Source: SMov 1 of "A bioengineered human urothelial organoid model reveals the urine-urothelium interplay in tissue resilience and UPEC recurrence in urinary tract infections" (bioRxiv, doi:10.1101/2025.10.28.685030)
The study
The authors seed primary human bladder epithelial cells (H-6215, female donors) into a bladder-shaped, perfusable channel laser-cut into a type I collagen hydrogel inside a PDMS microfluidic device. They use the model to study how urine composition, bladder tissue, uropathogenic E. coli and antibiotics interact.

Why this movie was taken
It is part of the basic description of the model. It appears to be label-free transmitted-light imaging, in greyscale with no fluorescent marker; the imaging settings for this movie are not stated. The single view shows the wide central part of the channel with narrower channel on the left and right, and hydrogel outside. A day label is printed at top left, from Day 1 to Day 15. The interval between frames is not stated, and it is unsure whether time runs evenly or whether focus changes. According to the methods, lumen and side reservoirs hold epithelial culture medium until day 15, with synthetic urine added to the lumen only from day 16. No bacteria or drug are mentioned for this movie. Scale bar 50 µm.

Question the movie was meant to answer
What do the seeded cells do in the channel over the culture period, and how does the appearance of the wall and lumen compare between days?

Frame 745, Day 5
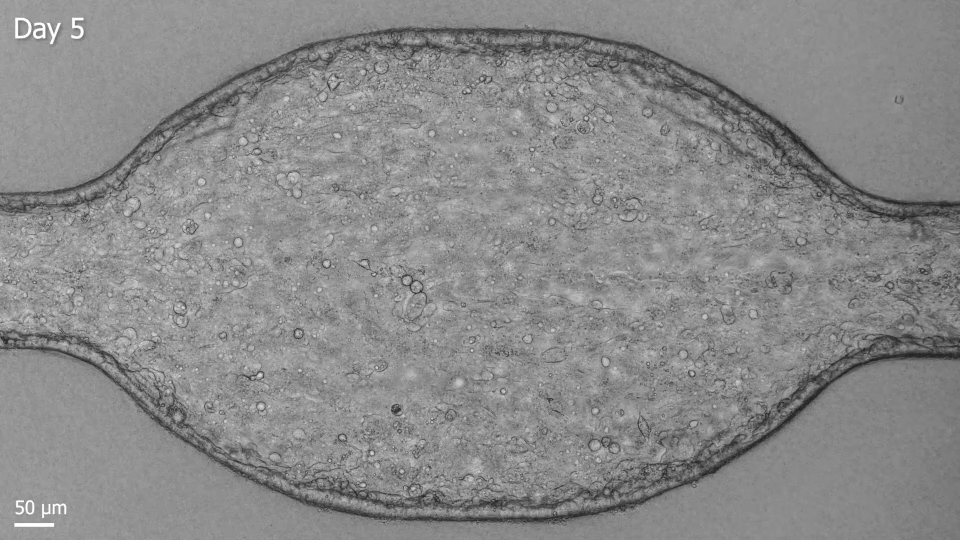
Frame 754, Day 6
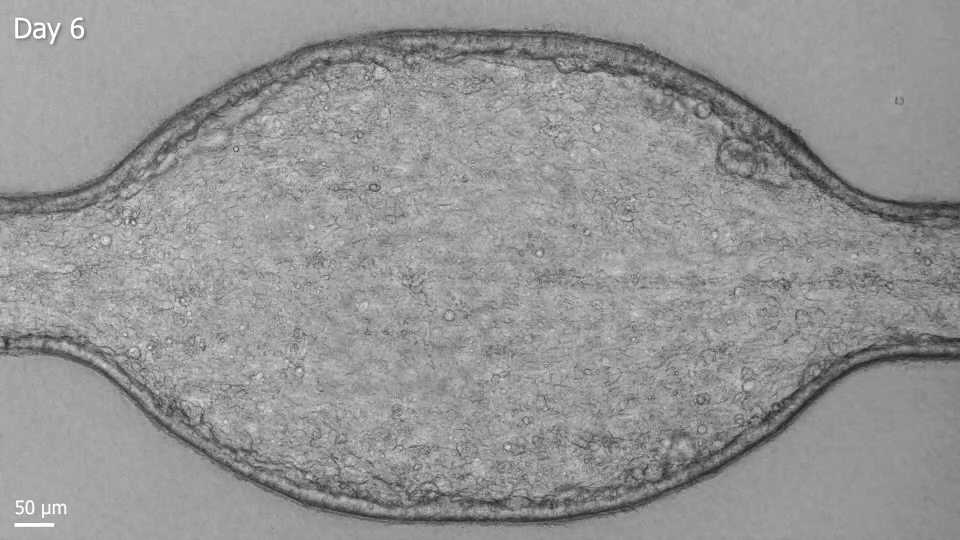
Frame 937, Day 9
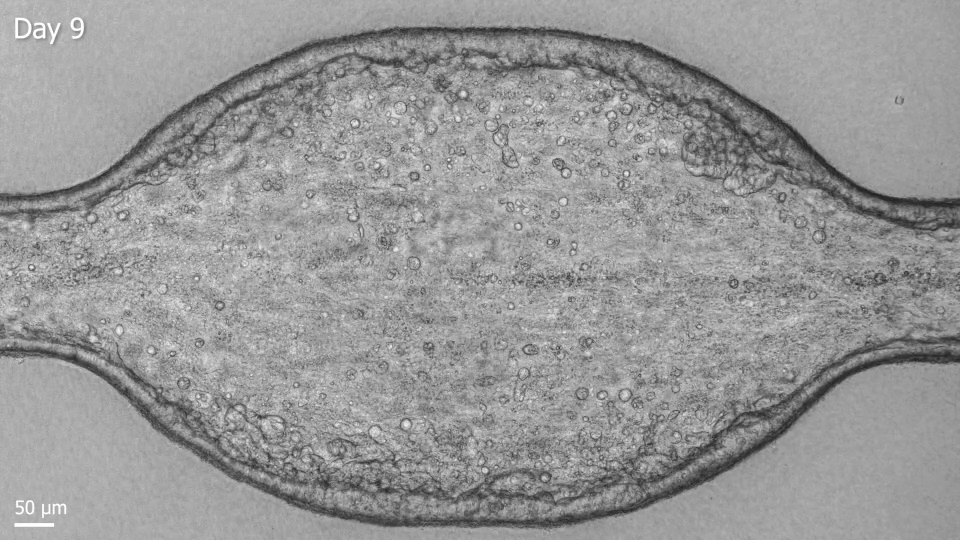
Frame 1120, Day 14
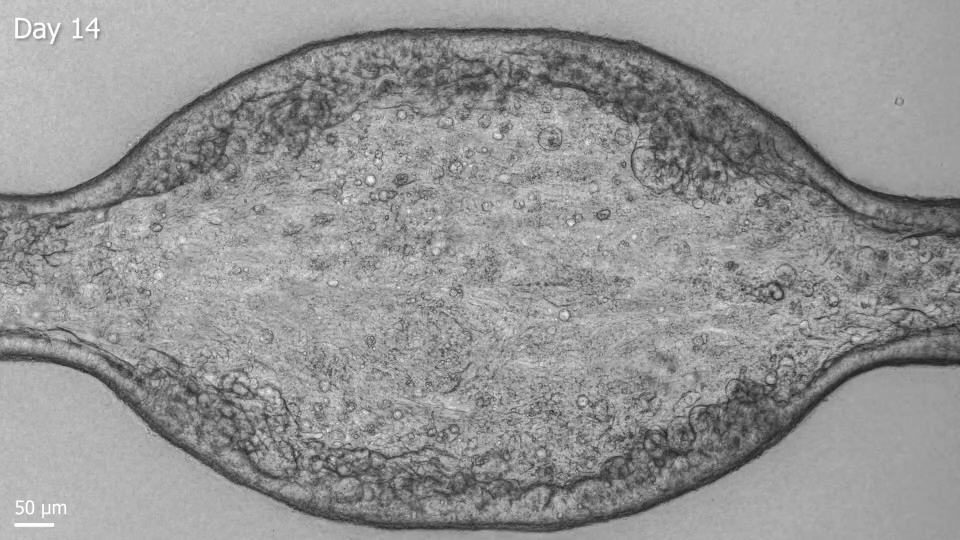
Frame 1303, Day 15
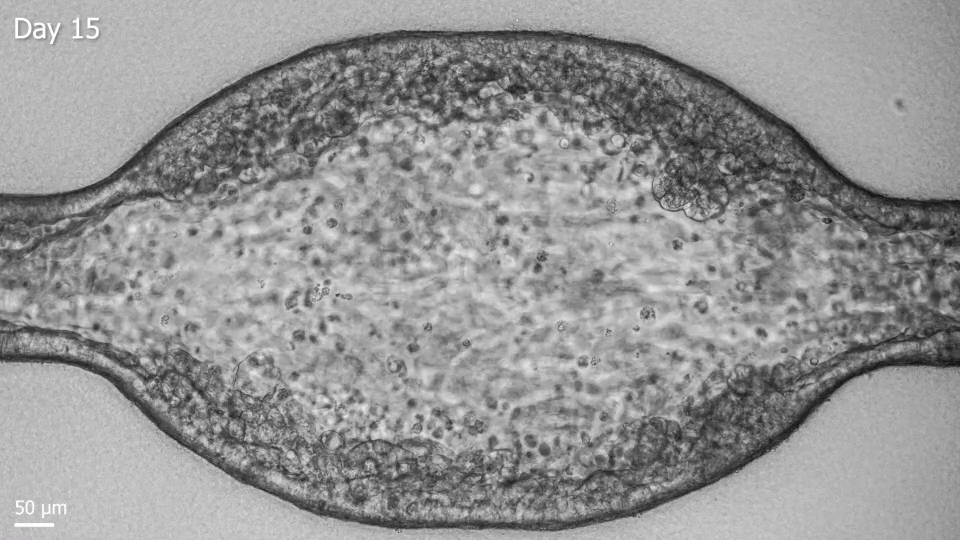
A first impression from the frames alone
A focal mass grows from a rounded body to a multilobed rosette projecting into the lumen. Frames: a curved-rim structure about 60 um across is present on Day 6, has two lobes on Day 7, is cobbled on Days 8-10, and has a scalloped, rosette-like outline on Days 12-15. It stays at one site and remains attached while the surrounding wall thickens. On Day 15 it focuses with the side wall rather than with the carpet. Inference: local hyperplasia, recruitment of shed cells, a clonal outgrowth, or a lobed structure with small fluid spaces. Petal-like lobes could mean radial organisation around a micro-lumen, but no lumen is shown.

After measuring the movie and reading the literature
Lobed tissue mound appears and enlarges in mini-bladder
In one lab-grown human mini-bladder, a rounded body seen at one shoulder of the wall on Day 6 is followed by a larger, lobed mound bulging into the cavity; two other mounds form in the same tissue, and similar bulges are visible, without comment, in the paper's stained tissues.

What could not be tested comes first. The step between the Day 5 and Day 6 images was not filmed, and there is no label for division, death, lineage or a lumen, so the cause of this mound is untested.

What is seen, in one device: a rounded, sharply bounded body at the upper right shoulder on Day 6, absent from the Day 4 focus sweep and the single Day 5 still. A second lobe is present on Day 7, a cobbled mass on Days 8-10 and convex lobes on Days 12-15. By one set of hand outlines the area rises from about 2,600 to 7,100 square micrometres from Day 6 to Day 14; width does not rise at every step, and tip distance to the outer wall (100 to 169 micrometres) includes thickening of the wall behind. On Day 15 the mass comes into best focus with wall tissue rather than the floor, though its focus curve is broad.

Three parts of the first reading change. Days 5-14 are stills joined by dissolves, and Day 4 and Day 15 are largely focus sweeps, so identity between days is inferred. The mass does not stay put: its outline centre shifts about 77 micrometres. The petals are an outline; radial texture is no stronger than at random sites, but synthetic tests show that only strong spokes would have stood out.

The mound is not unique. Two more form in this device, neither from a visible ball. At least three domes are seen in SMov2, none in sampled frames of SMov3. Scalloped projections are pictured in Fig 1C, E, G and S2A while Fig 2B walls look smoother. The text read does not describe them; it admits variable layer number and high proliferation.

For this mound, a settled aggregate or folded flap fits the abrupt start best, because one cell could hardly make such a body in about a day. A second contour inside the wall on Days 4-5 hints at a flap. But only one of two such contours was followed by a ball, and only one of three mounds began as one, so ordinary uneven hyperplasia remains a strong rival.

Uneven thickening with areas of hypertrophy is known in cultured human urothelium (PMC5775255), and urothelial balls of this size form in collagen (PMC5878195). What is left as new is a single daily-imaged case of a ball followed by a lobed mound in a concave lumen.

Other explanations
1. Ordinary local hyperplasia or buckling of a crowded multilayer, with no settled aggregate or flap (about 30%). For: 2 of 3 mounds arise without a visible ball; whole wall thickens; authors admit variable layer number and high proliferation. Against, for this mound: abrupt, sharply bounded ball beside a thin wall.
2. Recruitment of shed cells with little division (about 13%). For: many rounded cells lie free from Day 8 (seen, not counted). Against: smooth continuous rim. Viability untested, so settled or dying cells are not excluded.
3. Closed cyst or micro-lumen (about 6%). For: concentric rims Days 6-7; one SMov2 dome with nuclei round a darker centre. Against: no radial excess (limited sensitivity); the dark centre may be poor deep staining.
4. Clonal or papilloma-like outgrowth (about 4%). For: 2.8-fold area. Against: abrupt start, several mounds; no lineage data.
5. Editing or focus artefact (about 2% for the mass). Dissolves and sweeps do create the apparent smooth growth and the lobe changes within Day 15, but a body is visible in 8 of 8 stills from Day 6 to Day 15. That these are one object is less certain.

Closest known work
All opened by keyword passages, none read in full.
NEAREST: PMC5775255, human urothelial organoids on transwells; HBLAK tissue shows multilayered zones beside thin zones and 'occasional areas of hypertrophy'. Same: uneven focal thickening of non-tumour human urothelial cells. Left as new: one lobed mound in a concave perfusable lumen seen in daily images, starting as a ball.
PMC5878195: UROtsa cells in collagen I form balls of about 50 um at 7 days and 75 um at 14, without hollow centre. Same: ball size. Differs: cell line, embedded, not on a wall.
PMC11078756: mini-colons, mutated cells form polyp-like then tumour structures over 5-10 days. Same: focal growth into a chip lumen. Differs: colon, induced oncogenes.
PMC6398478: MDCK and J3B1A monolayers detach from curved alginate tubes by contraction. Same: detachment from a concave wall, relevant only to the untested flap idea. Differs: no ball or mound in the passages read.
PMC12324606: bladder organoids on transwells; no mounds in the passages returned.
Not opened: the Nikolaev mini-gut paper cited by the source.

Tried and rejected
Continuous growth on film: rejected, Days 5-14 are stills with dissolves. Fixed site: rejected. Radial rosette: not supported; the synthetic control shows only strong spokes would have been detected, so not excluded. Automatic wall unwrapping was mis-traced near the right shoulder from about Day 9, so local wall thickness, and hence net projection, was not measured. Aggregate/flap seeding as a rule for all mounds: rejected on counts (1 of 3). Literature searches returned no filmed account of such mounds in urothelium; that is a limited search, not proof of absence.

